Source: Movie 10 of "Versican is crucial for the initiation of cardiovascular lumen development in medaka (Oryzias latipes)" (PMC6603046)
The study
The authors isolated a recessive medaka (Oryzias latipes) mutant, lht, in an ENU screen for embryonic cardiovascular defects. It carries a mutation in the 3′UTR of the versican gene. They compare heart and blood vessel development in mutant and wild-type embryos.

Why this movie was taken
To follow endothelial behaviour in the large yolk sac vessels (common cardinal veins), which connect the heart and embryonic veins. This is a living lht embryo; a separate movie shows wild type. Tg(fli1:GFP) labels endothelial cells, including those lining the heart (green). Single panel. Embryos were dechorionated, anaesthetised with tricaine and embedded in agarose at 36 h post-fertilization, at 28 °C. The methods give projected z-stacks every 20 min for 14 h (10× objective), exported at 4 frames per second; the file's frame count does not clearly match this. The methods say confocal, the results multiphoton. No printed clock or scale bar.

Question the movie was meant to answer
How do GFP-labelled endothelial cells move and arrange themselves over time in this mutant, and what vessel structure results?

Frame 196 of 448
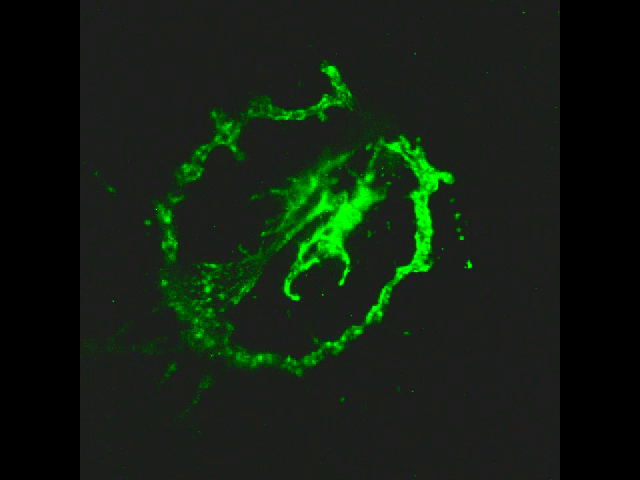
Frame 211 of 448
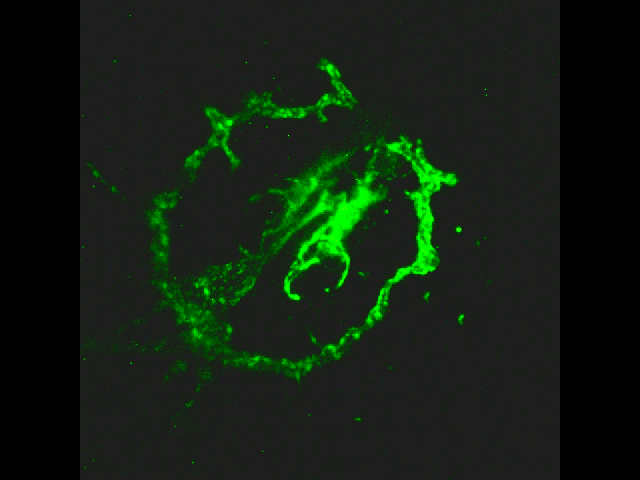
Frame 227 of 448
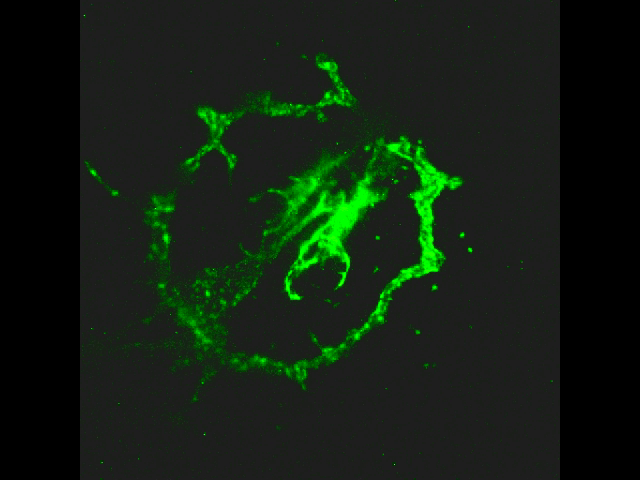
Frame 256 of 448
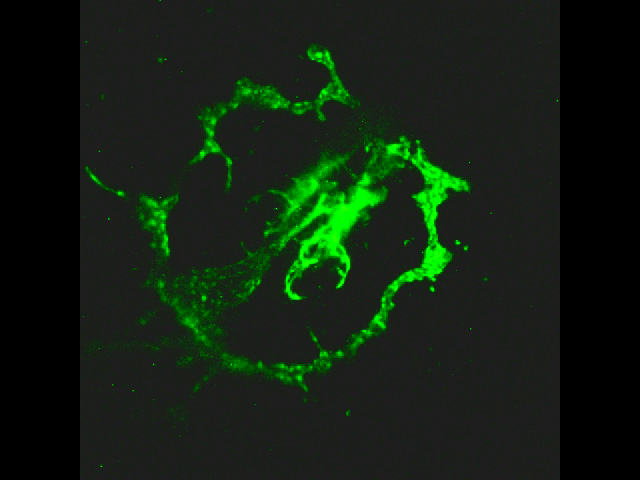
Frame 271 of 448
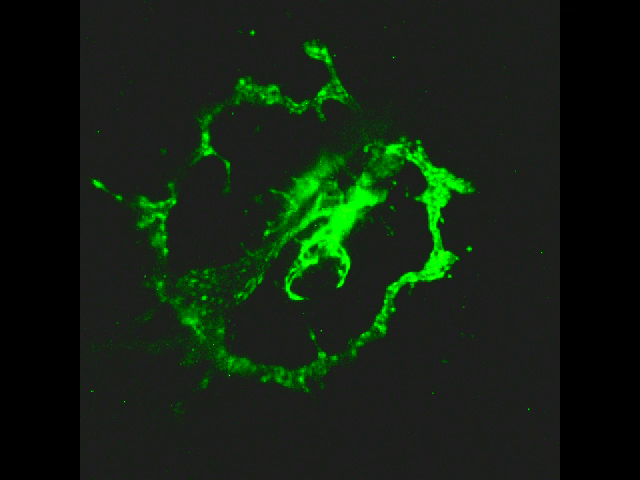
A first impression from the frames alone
Long-lived endothelial processes point inward toward the head while the walls move outward. Three separate processes project into the space between vein and head. The node's arm is clear from about 196 and is left behind as a curved filament. The spike from the heart-side row is recognisable from about 227 to the end. The spur near the band's trunk end lengthens into a thin, straight process by about 401 to 448. They persist across many time points, so they are not scan noise. Inference: they are either trailing attachments drawn out as the wall moves away, or sprouts toward the head. If trailing, failed rear release could itself stretch and tear the wall. The notes describe them separately and mostly as protrusion.

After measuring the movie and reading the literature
Inward vein threads: some are stretched, not growing
In one mutant medaka embryo, one of three thin threads on the head-facing side of the yolk veins lengthens throughout because the vein moves away from its nearly still tip, and the other two do so for only part of the time; similar threads occur in the one wild-type movie, and the paper's supplementary figure already draws them.

The limits come first. The wild-type movie speaks against a mutant-only effect, an automatic count of inward spikes failed, and neither anchorage nor tension can be tested in a projected movie of 30 volumes.

The common cardinal veins spread outward over the yolk, away from the head. In the lht movie three thin endothelial processes lie on the head-facing side, and all three are real. Each volume is held about 15 frames, and the head drifts less than 5 pixels.

The spur near the trunk end is the clearest. Its tip goes from x 404 to 426 while the wall behind it goes from 413 to 461, so it lengthens from 9 to 35 pixels without lasting advance toward the head. The heart-side spike holds its tip at y 324-331 from volume 15 to 23 while its base moves out 19 pixels, but from volume 25 it is reeled in and shortens to 16 pixels. The node's arm first extends, mostly along the wall, then stays put while the node recedes, and finally fades and drifts outward. So a nearly still tip with a moving base holds throughout in 1 of 3 and for part of the time in 2 of 3. An advancing tip can be detected this way: a WT outward sprout tip moves 52 pixels while its cord moves 40.

These motions favour processes drawn out by the departing vein over growth toward the head, but that cause is inferred. The further idea, that failed rear release tears the wall, is not supported. The wall thins beside the spike, yet another gap opens with no inward process, and the trunk-end spur stays joined.

Wild type has two inward processes. One lasts from volume 14 to the end on a continuous vein; the other reaches 23 pixels and then goes. Both begin by extending, as sprouts do, which counts against a pure trailing account. With one embryo per genotype, no difference in number, length or lifetime can be claimed.

The source paper already has the structures. It says lht sprouts 'could not retract into the main CCV'. Fig S10G puts arrowheads on the spike and the arm, S10H outlines the spike and the long spur, and S10A, B and D outline inward processes in wild type. It does not separate tip from base motion, and one spike it marks does later shorten. That small description, from three processes in one embryo, is what remains new.

Verdict: a real observation already drawn in the source, with a modest, partly supported refinement of its cause.

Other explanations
1) Sprouts that extend and fail to retract (the paper's reading), about 25%. For: P1 extends v13-v17; WT inward processes also extend. Against: P2 (to v23) and P3 lengthen without sustained inward tip advance; P2 later retracts, which contradicts 'could not retract' for that one.
2) Normal CCV feature in both genotypes, about 65%, compatible with the best explanation. For: 2 WT inward processes. The WT lower one extends (tip y 308 at v14 to about 296 at v16), is 22-27 px long at v24-v30, then tip recedes to 302; the WT upper one extends to 23 px and goes. Both WT processes show real tip advance, i.e. sprout-like starts, which speaks against a pure trailing account. Against: one embryo each; the WT lower tip abuts head tissue, so v19-v23 values are unreliable.
3) Early links to head vessels, about 15% for P3 and the WT lower process; P1 and P2 do not reach the head in projection.
4) Failed release tears the wall, about 7%. For: wall beside P2's base falls from about 90-150 to 15-30 grey levels at x 328-344 between v17 and v26. Against: a gap at x 256 (v20-v23) has no inward process; P3's base stays joined; the WT process sits on a continuous wall. Association in 1 place (P2), with P1's node also detaching; not in P3.
5) Drift, noise or repeated frames: rejected.

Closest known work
Nearest, opened: PMC6603046 (the source). Same structures, drawn in Fig S10 and called sprouts that could not retract. Left as new: only the tip-versus-base description in 3 processes of one embryo.
PMC2685470 (opened, passages): VE-cadherin knockdown zebrafish have persistent sprouting and a faulty CCV with retracted cells; no inward still-tip processes in the passages read.
PMC10299809 (opened, passages): TDP-43 loss gives ectopic trunk endothelial sprouts through fibronectin and integrin alpha4; no trailing attachments in the passages read.
PMC4338030 (abstract only, not opened): Egfl7 and cord-to-tube change in Xenopus cardinal veins.
PMC11081009, PMC9786993 (abstracts only, not opened): retraction fibres left by migrating cells are a known general phenomenon, not shown on this vessel.

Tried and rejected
Automatic spike counter for lht versus WT: failed its own check, as it missed P3 in all but v26-v27 and flagged head tissue; not used. High-threshold tracing of P2 broke at its thin neck; a low-threshold trace and the bead were used, with failures at v22 and v27. WT lower-process trace invalid at v19-v23. Mutant outward-sprout control failed; only the WT control is used. Wall-tear link: gaps not specific to process bases. Drift rejected. Nine literature searches found no report of inward drawn-out processes on this vein; weak evidence, since they match titles and abstracts only.

